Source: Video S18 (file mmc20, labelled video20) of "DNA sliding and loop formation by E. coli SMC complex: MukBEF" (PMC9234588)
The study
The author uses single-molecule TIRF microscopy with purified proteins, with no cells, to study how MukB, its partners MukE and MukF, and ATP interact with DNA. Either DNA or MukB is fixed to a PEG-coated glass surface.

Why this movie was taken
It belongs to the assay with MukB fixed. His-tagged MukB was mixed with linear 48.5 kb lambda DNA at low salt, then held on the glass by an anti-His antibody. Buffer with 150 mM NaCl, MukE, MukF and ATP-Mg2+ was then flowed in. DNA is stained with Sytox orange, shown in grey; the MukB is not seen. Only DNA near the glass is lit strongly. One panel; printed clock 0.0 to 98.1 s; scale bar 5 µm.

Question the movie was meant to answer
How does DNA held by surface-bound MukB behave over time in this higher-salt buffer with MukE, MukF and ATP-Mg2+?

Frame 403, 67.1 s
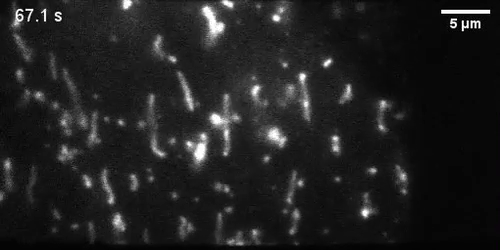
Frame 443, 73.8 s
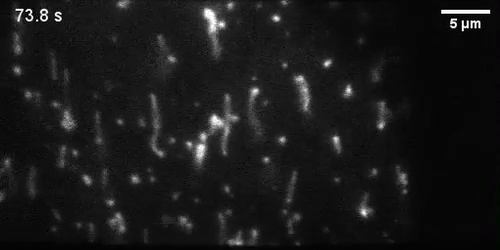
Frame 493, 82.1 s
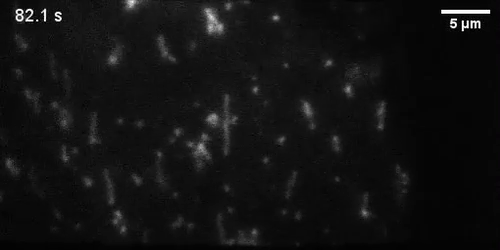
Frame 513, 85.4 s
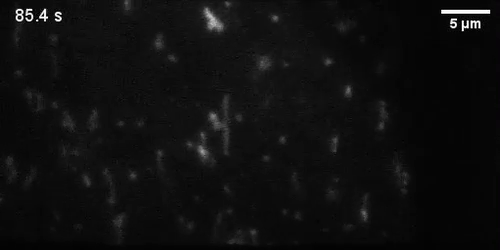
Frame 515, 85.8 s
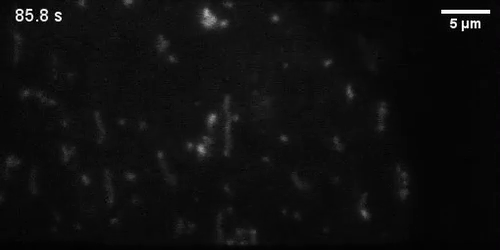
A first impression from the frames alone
Dimming begins late, at about 60 s, which suits dye loss or a change in buffer or light better than simple bleaching. Seen: lines and spots stay about equally bright for the first minute, then DNA and background fade together, almost to nothing by 98 s, while what remains stays sharp. Known: simple bleaching under constant light starts at once, whereas SYTOX Orange binding is reversible and weakened by salt. Inference: the fade may mark the effective arrival of the 150 mM NaCl buffer, or of buffer with less dye, which the movie does not mark. If so, much of the earlier 'survival in 150 mM NaCl' would describe DNA still in the earlier buffer. Falling laser power or a drifting TIRF angle would also fit.

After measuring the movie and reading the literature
Late fade may mark changing dye or buffer
From about 55-60 s all the stained DNA in this one movie fades together about 50-fold while much of it is still held on the glass, and DNA lets go more often from about 70 s, which fits a change in the liquid or its dye better than simple bleaching, although the cause was not tested.

The tests that would settle the cause, a tracer dye, a laser log and constant dye in all buffers, cannot be run on this file, and there is one movie of this condition. What follows is therefore seen for the fade and inferred for its cause.

The late fade is real. DNA spots that stay in place fall to 62% at 70 s, 31% at 80 s, 9% at 90 s and 2% at 99 s; all 65 persistent spots tested reach half between 69 and 86 s. A simple exponential fails; a logistic curve fits best, with a delayed Gaussian close behind. The first minute is less quiet than it looked: brightness creeps up by about a fifth, the picture sharpens at 28.7 s, probably by refocusing, and a stray-light-like rise occurs at 36 s.

Much of what fades is the stain. After dividing by the shared fade, 69 of 96 spots are still there at 82-88 s; without it only one would be counted. Background keeps about a quarter of its level while DNA keeps 2%. That speaks against a pure laser drop, unless the remainder is room light.

Beneath the fade, DNA is also leaving. Of 28 merged abrupt losses, 9 fall in the 37 s before 70 s and 19 in the next 18 s (p = 1.5e-4, cut chosen after looking). Fading alone gave none in 620 simulated traces, though without video compression. A change of solution could explain both stain loss and DNA loss. Against this, losses do not rise in 60-70 s, when the stain is already falling, late spots do not all fade alike, and accumulated light damage could raise losses by itself.

Salt alone is probably not enough, since DNA stays bright in two other 150 mM NaCl movies. A wash with less dye is more likely; Methods do not say whether this wash held dye. SYTOX Orange is known to bind reversibly. Onset at 60 s does not date the buffer's arrival, and the reader's remark on 'survival in 150 mM NaCl' does not match the paper, which claims wash-off here.

The paper does not mention the fade. The DNA that is very likely shown in Fig. 4H does leave in real steps, most of them within the fade. 'Most washed off' is only partly shown in this movie: 34 of 96 spots leave by 88 s. My verdict: a staining effect of a known kind, worth a caution on release times, with dye or buffer exchange about 60% likely.

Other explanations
Falling laser power, ~14%: fits the shared timing. Predicts laser-excited background falling as far as DNA (seen 25% v 2%) and no rise in losses. Survives if the floor is room light and the losses are photodamage.
TIRF angle or beam drift, ~10%: could spare glass autofluorescence. Predicts mobile DNA dimming before anchors; in the one DNA tested (x = 227) the mobile/anchor ratio rose, 0.75 at 30-40 s to 0.90 at 70-80 s. No visible footprint shift.
Simple bleaching, ~6%: exponential fails; mmc21 declines slowly instead. Bleaching once dye supply stops belongs to the best explanation.
Release of DNA alone, ~5%: real for 34 of 96 spots, but most others fade in place.
Focus drift as main cause, ~3%: widening 2.2 -> 2.5 px by 73-80 s is too small, and the field mean also falls.
Rising losses without any buffer change (accumulated photocleavage) remain open whichever cause of the fade is right.

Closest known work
Nearest opened: PMC4557362. Same: SYTOX Orange binding is reversible and dye is lost on moving DNA to dye-free buffer. Differs: optical tweezers, no SMC protein, no delayed fade in a flow cell. Left as new: only that this movie shows a shared late fade overlapping with DNA release, in 1 movie. PMC10132971 (opened): Smc5/6 high-salt wash on SYTOX-stained DNA with short illumination; differs in 1 M salt, end-tethered DNA and scoring protein loss. PMC6868158 (opened): drawbacks of dyes and salt limits of DNA-binding fluorescent proteins; does not test this. PMC9234588: source, opened. PMC4937444: listing only, topological loading of MukB.

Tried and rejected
Spatial front of dimming: none clear, weak x trend only. DNA tightening from dye loss: inconclusive; side-to-side motion falls at 80-90 s in one DNA (1.63 -> 1.23 px) and rises in another that is being released. First fits over 0-100 s were spoiled by the sharpening at 28.7 s and redone from 30 s. Duplicate frames: none. Texture jumps from compression at 78.0 and 85.0 s do not coincide with most losses, but the fade-only simulation has no video compression, so the 80-88 s losses are less secure; without them the rise has p = 0.016. Brighter half of spots: 5, 0, 6, 7 losses in the four windows. The earliest merged event (33.0 s) looks like DNA passing by, not a release; dropping it would not weaken the rise. A simpler threshold count agrees roughly: 26 of 96 lost by 82-90 s.

